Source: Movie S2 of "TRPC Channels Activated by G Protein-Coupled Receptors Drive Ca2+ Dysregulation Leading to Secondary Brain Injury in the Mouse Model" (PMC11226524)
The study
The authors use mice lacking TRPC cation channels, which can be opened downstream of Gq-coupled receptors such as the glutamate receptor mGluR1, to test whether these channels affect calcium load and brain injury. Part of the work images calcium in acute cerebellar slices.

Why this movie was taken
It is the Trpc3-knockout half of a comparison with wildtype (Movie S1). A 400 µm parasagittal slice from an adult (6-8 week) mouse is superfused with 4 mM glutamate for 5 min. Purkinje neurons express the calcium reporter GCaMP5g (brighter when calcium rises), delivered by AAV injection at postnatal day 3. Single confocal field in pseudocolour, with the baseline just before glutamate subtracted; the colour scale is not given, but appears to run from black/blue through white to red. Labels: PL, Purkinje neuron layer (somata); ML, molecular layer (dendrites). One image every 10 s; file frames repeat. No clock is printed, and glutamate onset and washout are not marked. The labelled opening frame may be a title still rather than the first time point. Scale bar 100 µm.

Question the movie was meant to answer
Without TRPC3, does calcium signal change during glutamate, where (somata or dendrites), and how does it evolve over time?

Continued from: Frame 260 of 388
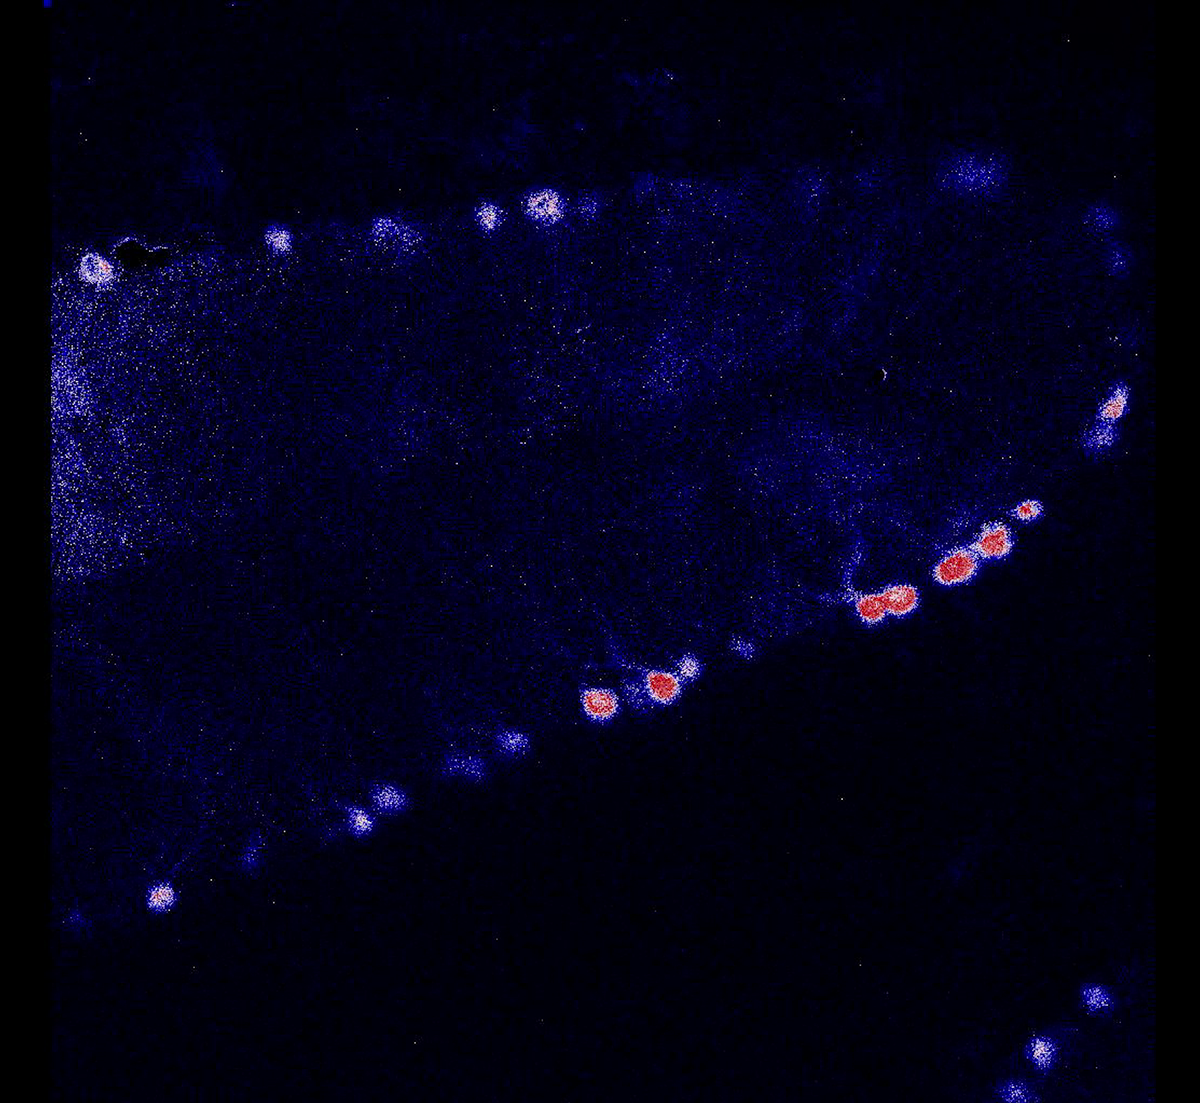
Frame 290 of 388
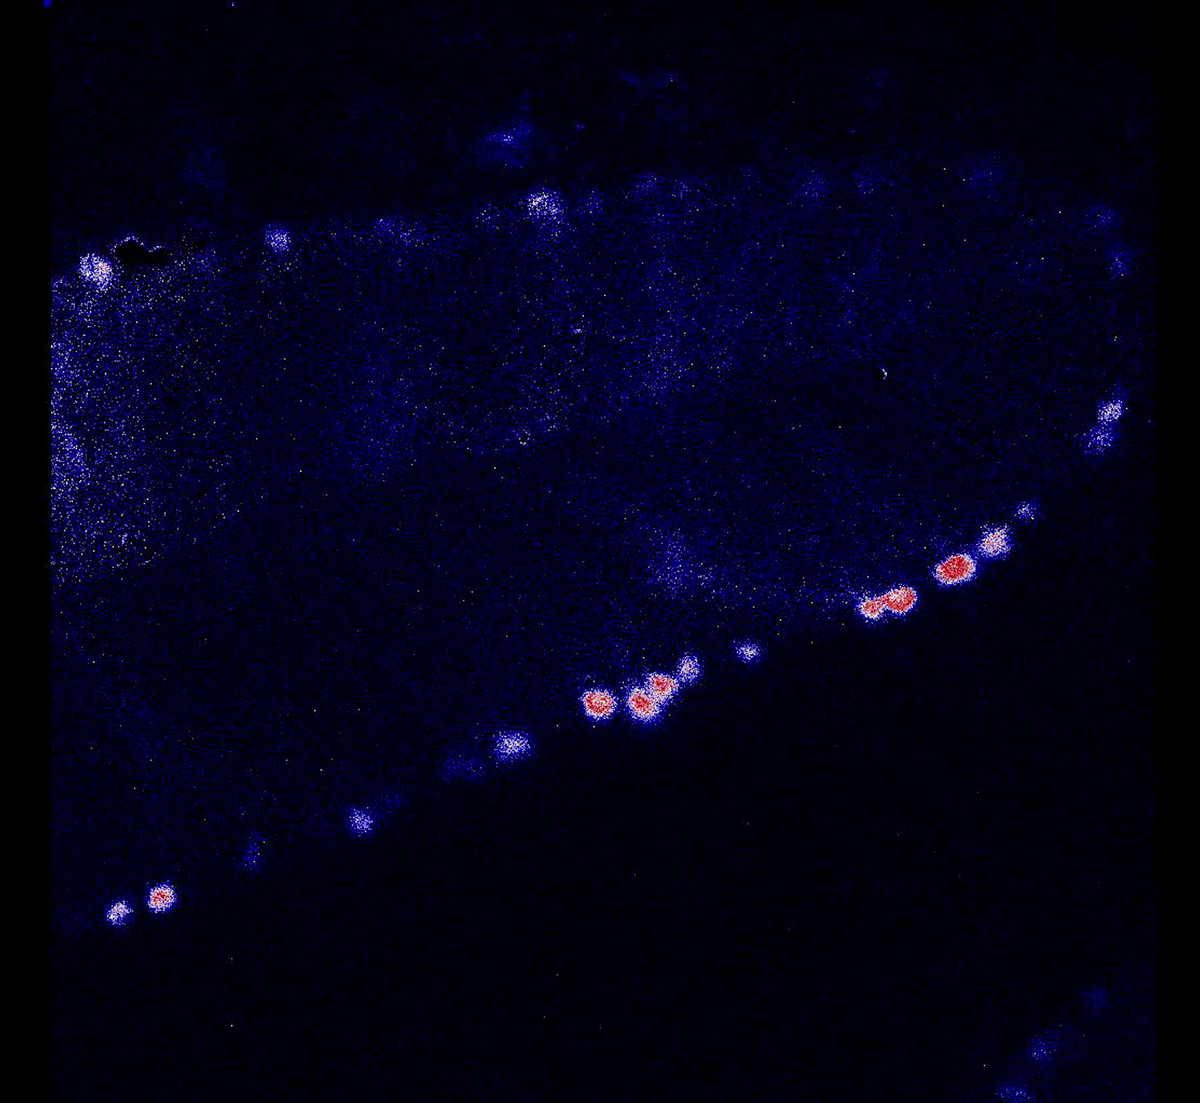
Calcium is now falling in more knockout Purkinje neurons than it is rising in, though new cells still join. Near the fold's end the fan and trunk fade within one sampling step, then their somata and neighbours dim more slowly. Upper-bank cells and those beyond the fold weaken too. If each image is 10 s and glutamate began no earlier than the live recording, about 200 s have passed. The decline would then precede washout, implicating desensitised receptors, inactivated calcium channels or emptied stores, with extrusion continuing.

In the middle of the lower bank, a faint soma beside the strong one climbs over three steps as the thin branches nearby fade. Those branches may belong to this cell, so my earlier assignment is uncertain, though dendrite-before-soma order still holds. A haze in the molecular layer shifts toward this bank over about 20 s, consistent with inward spread through out-of-focus arbors. Far along the bank, a new soma lights abruptly beside one that has strengthened.

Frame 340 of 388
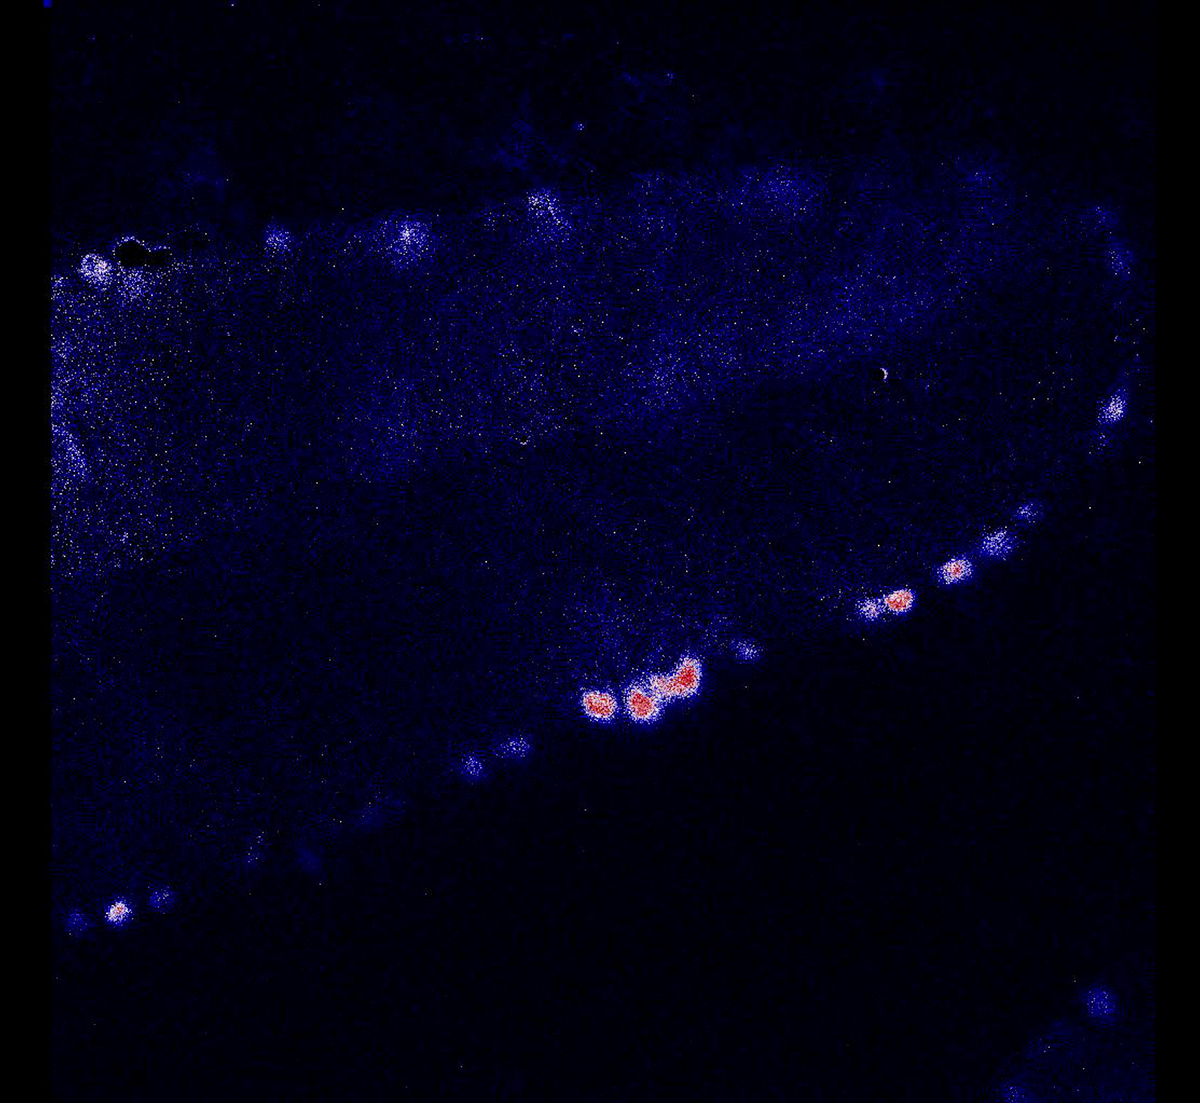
Dendritic calcium appears to reach the somata in the middle of the lower bank. The molecular-layer haze moves to the bank over two or three sampling steps, then weakens as the rightmost soma of the cluster climbs over several steps to its strongest level. This supports the inward, dendrite-to-soma sequence in the knockout, at a pace suiting regenerative IP3-driven release or slow depolarisation, though the out-of-focus haze cannot be assigned to one cell.

In the same cluster, one soma falls sharply and recovers over about 30 s while its neighbours hold position. That favours real calcium fluctuation, perhaps extrusion followed by renewed entry or store release, over focus drift.

Elsewhere load keeps turning over. Somata near the fold's end decline; far along the lower bank, one cell peaks for several steps then fades as its neighbour dims. Beneath the upper bank, dendritic haze broadens while two diffuse somata brighten. It stops along a midline edge, probably the pial boundary between the banks' arbors.

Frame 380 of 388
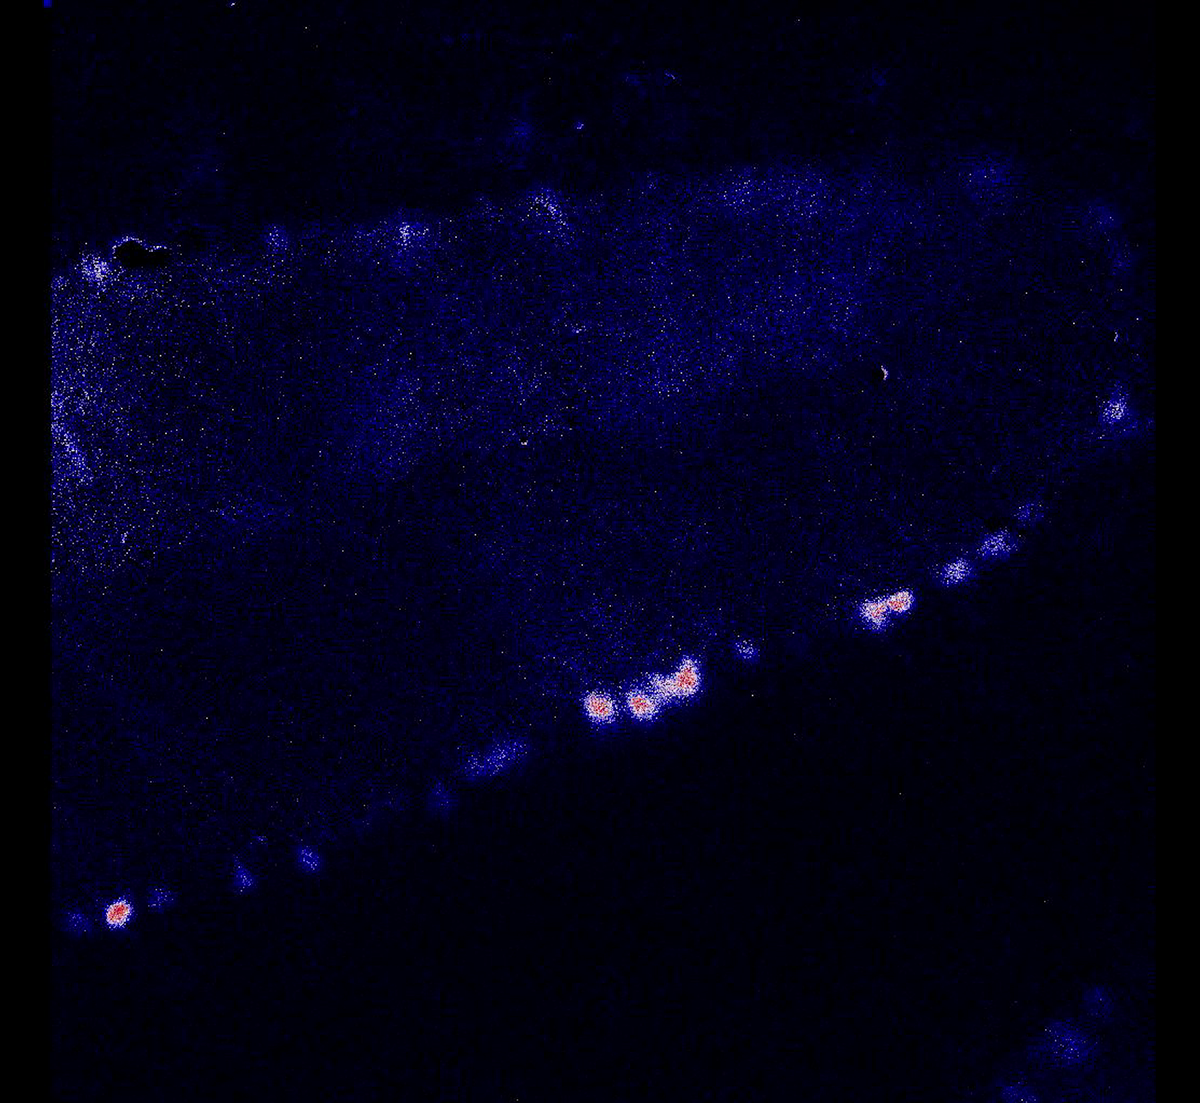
Somatic calcium in the knockout Purkinje neurons is easing overall but still turning over cell by cell. In the mid-bank cluster, the rightmost soma dips and largely recovers over about 20 s while faint haze above the cluster strengthens, then weakens, though the haze cannot be assigned to one cell. Toward the fold's end, one soma fades steadily as a weaker neighbour two places along brightens moderately. Far along the lower bank, the cell that had faded is strong again after dipping for only one image, and two faint somata join nearby. Upper-bank somata weaken, and the diffuse molecular-layer haze there persists but draws back from the fold's end.

Rebounds in single cells suggest extrusion alternating with renewed voltage-gated entry or store release, not permanent failure of calcium control. About 280–290 s of live recording have passed, so the 5 min exposure may not have ended and recovery after washout is untested. Without TRPC3, both compartments still respond. Somata keep well over half of their peak signal, whereas resolved dendrites lit only briefly and just diffuse molecular-layer signal remains.

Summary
Glutamate drives Purkinje calcium through AMPA depolarisation with voltage-gated entry, and through mGluR1 with IP3-mediated store release; this knockout removes the TRPC3 route. Times assume ten file frames per 10 s image from frame 90; the first image fills twenty frames, so later times could be 10 s too long. One soma was already raised at 0 s. At about 40 s branch tips lit at the pial edge of one arbor, and by 50 s scattered somata had joined. Between 70 and 110 s the load became widespread, and in that arbor a bright band moved inward at roughly 4 µm per second, reaching its primary dendrite at about 100 s. The opening title still is the image at about 110 s, enlarged. Resolved dendrites then dimmed while many somata stayed high, although new arbors lit until about 170 s. From about 200 s most somata weakened, individual cells rebounded or newly appeared, and faint diffuse signal slowly grew in the upper bank's molecular layer. Extrusion, receptor desensitisation and channel inactivation probably explain the decline. Movement through focus may contribute, since many late somata are not those seen at the peak.

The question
Mostly answered. Without TRPC3, calcium signal clearly rises in somata and dendrites (frames 130–200). Somatic signal is more widespread and longer lasting, still about two thirds of its peak at the end. Resolved dendritic signal is patchy, strong mainly in one arbor, and brief (about 40 s above half maximum). In the wildtype slice (Movie S1), lit dendrites covered about 14% of its labelled molecular layer at peak, against about 2% of the molecular layer here. This agrees with the authors' description of attenuated dendritic loading. But these are single slices, wildtype labelling is far denser and the colour scale is not given, so the size of the deficit is not measured. Two features do not depend on TRPC3: dendrites fade quickly in both slices (about 50 s in wildtype), and some arbors in both light first as isolated tufts. Wildtype somata fell almost to baseline, unlike these. Onset and washout are unmarked, so latency and recovery are untested.

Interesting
1. Arbor signal preceded the nearby soma or moved inward in several places (frames 130–190, 250–260), but one mid-bank soma rose 20–30 s before its own branches (150 versus 170). Glutamate entering across the pial surface, or store release spreading inward, fits the slow band; somata can also start independently. Moderate confidence, as tilt through focus is not excluded. Test: faster volumetric imaging of sparsely filled cells, with mGluR1, IP3-receptor or calcium-channel blockers and local glutamate puffs.

2. The mGluR agonist DHPG, in what appears to be the same knockout fold (Movie S4), raised only a few somata, late, with lit soma-layer area under a tenth of that seen here and no clearly resolved arbor. The authors attribute somatic loading mainly to mGluR1-driven store release; the comparison suggests ionotropic depolarisation adds much of the glutamate response. Low to moderate confidence, because drug order and store depletion are unknown. Test: glutamate with AMPA receptors blocked, and DHPG on fresh slices.

3. Single somata fell and rebounded within about 30 s while neighbours held (frames 290–350). Clearance may alternate with renewed entry or release, so calcium control has not failed permanently. Moderate confidence. Test: simultaneous patch recording and imaging, then a long washout.

4. Late somata often light about 10 µm from earlier ones, probably as different cells at another depth (235 versus 245). Glutamate may reach deeper cells later, or swelling may move tissue through focus. Test: a calcium-insensitive red marker with z-stacks, and reduced chloride or hyperosmotic solution to limit swelling.

